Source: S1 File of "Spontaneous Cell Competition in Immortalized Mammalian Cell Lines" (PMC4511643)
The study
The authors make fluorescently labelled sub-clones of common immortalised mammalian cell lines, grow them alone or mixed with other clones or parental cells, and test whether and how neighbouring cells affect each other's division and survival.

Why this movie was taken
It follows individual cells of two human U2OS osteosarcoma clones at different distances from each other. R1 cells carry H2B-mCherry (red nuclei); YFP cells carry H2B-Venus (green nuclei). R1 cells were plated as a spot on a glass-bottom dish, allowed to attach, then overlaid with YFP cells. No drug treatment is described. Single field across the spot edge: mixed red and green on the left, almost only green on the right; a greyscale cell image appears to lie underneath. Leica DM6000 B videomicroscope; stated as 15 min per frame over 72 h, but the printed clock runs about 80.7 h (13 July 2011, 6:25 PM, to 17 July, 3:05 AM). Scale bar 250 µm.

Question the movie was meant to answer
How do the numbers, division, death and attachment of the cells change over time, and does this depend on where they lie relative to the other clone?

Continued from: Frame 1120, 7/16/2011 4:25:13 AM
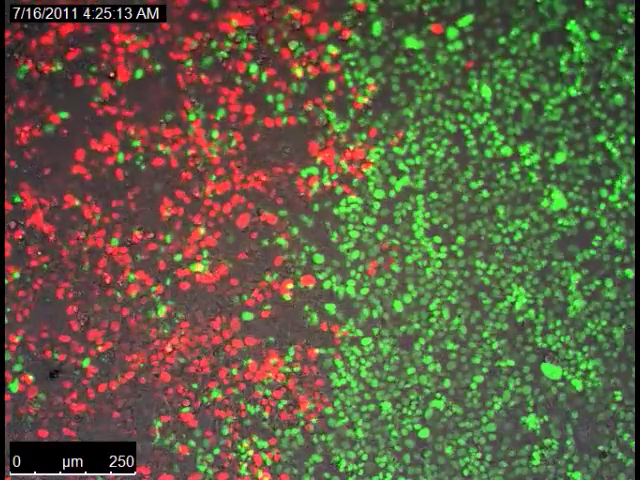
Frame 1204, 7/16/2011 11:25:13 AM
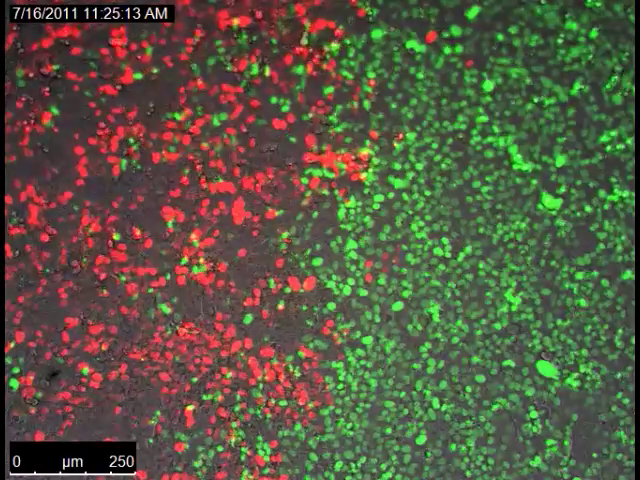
YFP cells in the mixed zone are still dying in small groups while neighbours survive, whereas R1 numbers hold. Deep in the spot, a YFP group acquires dark-rimmed bodies by about two hours and keeps them, with weak H2B-Venus, for more than four more; this persistence fits apoptotic remains better than mitosis. YFP cells just beside it keep bright nuclei, as does an isolated YFP cell near the edge, so whatever kills is patchy or slow.

One bright mixed-signal cell loses its H2B-mCherry signal between two and three hours in, leaving YFP nuclei there. Overlap with a moving R1 cell now explains that one better than fusion.

R1 cells draw into tighter clusters, with wider gaps and more dark-rimmed bodies between them late on. Because their count hardly changes, the gaps come mainly from clustering, with some death probably balanced by division; one faint R1 nucleus in the spot does appear to part into two. Outside, the YFP carpet stays dense, its giant cell survives, and the R1 cells beyond the edge persist.

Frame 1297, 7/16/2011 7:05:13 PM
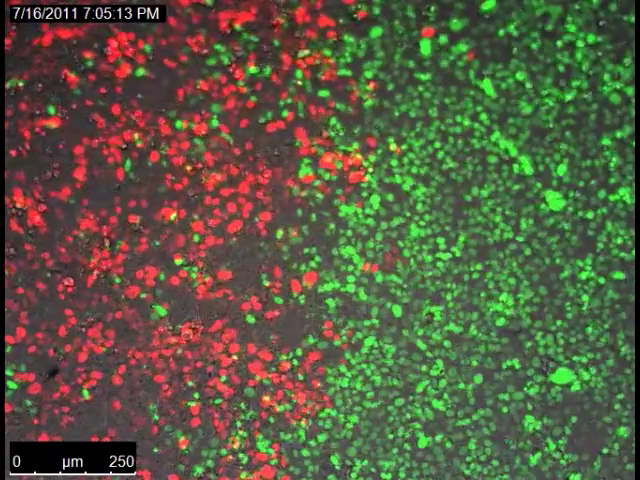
YFP cells deep in the spot are still being lost in small groups, while near its edge they still divide. The YFP group that had acquired dark-rimmed bodies shrinks over about four to five hours to one or a few labelled cells, some mixed-signal. Its bodies also thin out, so death followed by dispersal or engulfment of the remains is likely, though survivors may also have crawled away. Near the edge, one bright YFP nucleus elongates, parts into two and both persist, most likely a division. Other YFP cells also persist, including isolated ones and a string that regroups between R1 cells, so the loss is patchy and heavier away from the carpet.

The tightest R1 cluster opens between two and four hours into many separate, smooth oval nuclei, and R1 numbers hold. Some R1 death probably continues: deeper in the spot, dark-rimmed bodies build up around speckled H2B-mCherry and remain for hours.

Outside, the YFP carpet stays dense. Its giant cell shifts slightly and its nucleus becomes less regular, without fragmenting. R1 cells beyond the edge survive.

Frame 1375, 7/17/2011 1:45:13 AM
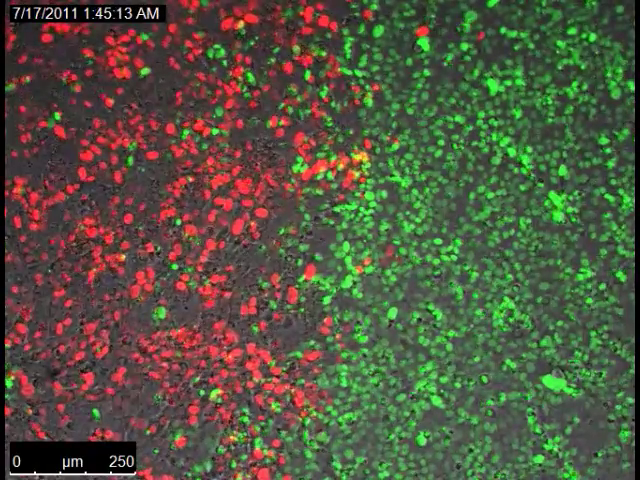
Cells are still dying where the clones meet, while the survivors mostly stay put. Near the upper edge of the spot, unlabelled, dark-rimmed spheres collect between R1 and YFP cells from about two hours in and grow into a tight group over the next three or so. This fits dead cells or apoptotic bodies gathering, though their clone cannot be read. Their apparent loss in the last hour coincides with a focus change that roughens the background everywhere, so it does not show clearance.

At the boundary, YFP signal builds up over several hours within one R1 cluster, leaving several mixed-signal cells. YFP cells crawling onto R1 cells is likeliest, with uptake of remains possible.

Deep in the spot, many R1 nuclei remain smooth ovals, and only scattered YFP cells survive. In the carpet, one lobed, ragged giant YFP mass opens into two separate bright nuclei, so it was two large neighbours pressed together rather than one cell fragmenting; the largest giant nucleus stays in one piece beside grainy neighbours. Another carpet nucleus parts into two, probably a division. The clone boundary and the R1 cells beyond it persist.

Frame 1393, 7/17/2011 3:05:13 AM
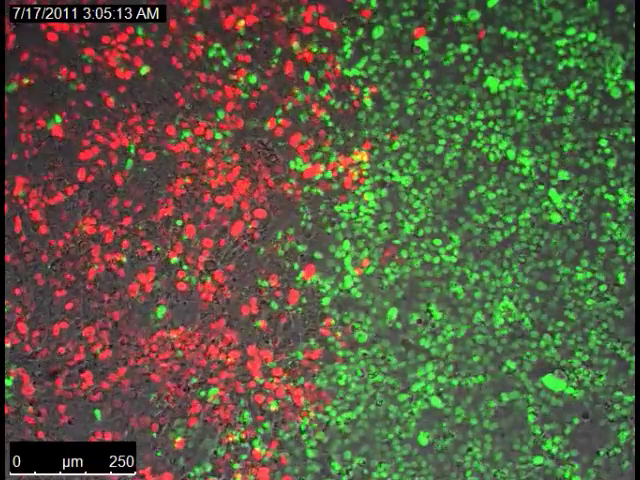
The system ends close to where it stood 80 minutes ago: surviving cells hold their places, and neither clone visibly changes in number. Such steadiness fits slow, piecemeal turnover, too slow to show over this interval. Isolated YFP cells still sit bright among R1 cells, and the mixed-signal cluster at the boundary persists, so stable overlap or uptake of remains is likelier there than brief passing contact.

A grainy patch of unlabelled, rimmed bodies stays put between R1 cells near the edge, probably uncleared remains of dead cells. In the carpet, the giant YFP nuclei stay whole without scattering.

Across the movie, YFP nuclei among R1 cells fell by about half, and by about 80% in the part of the spot farthest from the carpet, while the carpet stayed dense. Cells of both clones divided, YFP cells inside the spot among them, so the loss there is not a simple block to mitosis; death of YFP cells or of their daughters must contribute. R1 numbers rose only slightly, with division probably offset by death. Contact with R1 is a plausible cause, but the YFP cells' sparser start, dispersal and poor attachment remain alternatives.

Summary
Two U2OS clones, labelled by chromatin-bound H2B-mCherry (R1) or H2B-Venus (YFP), share a dish as neighbouring populations of motile, adherent cells. At the start (13 July, 6:25 PM), YFP cells lay singly and in clumps among spread R1 cells, and densely beyond the spot edge. Cells of both clones divided. In the carpet, YFP nuclei repeatedly condensed and separated into two; R1 cells did so in the spot from 14 July, and YFP cells there did so too on 15 July. Even so, YFP nuclei within the spot fell from about 208 to 98 detected, with the steepest drop around 11 AM to 3 PM on 14 July. Some broke into speckled remains or shrank away; other clumps dispersed. Some R1 cells stayed rounded or fragmented, and R1 numbers rose only about 13%. At the end (17 July, 3:05 AM), the carpet was still dense, scattered YFP cells survived in the spot, and the boundary remained. Cell movement per frame runs smoothly through the two clock stalls, so each hides many hours and rates are uncertain.

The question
The movie answers largely for number and partly for cause. YFP loss depends on position: detected nuclei fell by about 80% in the third of the spot farthest from the carpet, about 60% in the middle third and about 20% near the edge, while the carpet held or packed slightly tighter. Dimming affects counts, but the carpet's recovered late while the spot's did not. Division continued in the carpet and, for some YFP cells, among R1 cells; death is seen best in the mixed zone. How division rate varies with position was not measured. Migration from the carpet could also keep the edge stocked. Detachment was not separated from death. Contact with R1 is a plausible cause, but the YFP cells' sparser start and poor attachment compete with it. With no R1-only field here, R1 losses cannot be attributed to YFP cells.

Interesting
1. R1 cells divide in the spot yet barely increase over about 80 clock hours despite open substrate, although U2OS cells commonly double in about a day or slightly longer. Death probably offsets division. Two R1 nuclei isolated in the carpet became four by two traced divisions, so YFP neighbours do not simply block R1 mitosis. Confidence is moderate for the balance, low for its cause. Track lineages with a caspase dye, in R1 alone and mixed.

2. The clone boundary stays within roughly 100 µm of its starting place, and the dense, dividing YFP cells do not fill gaps within the spot, although individual cells crawl. Repulsion, modified substrate or death of entering cells could explain this; confidence is high for the pattern, low for the cause. Track border cells, and plate YFP cells on matrix left by removed R1 cells.

3. Mixed-signal cells persist at the edge, including a cluster in the last frames. Some earlier ones resolved as overlap; lasting ones could be cells riding on neighbours, uptake of remains or, less likely, fusion. Confidence is low. Confocal stacks with a membrane label, plus sorting and ploidy analysis, would separate these.

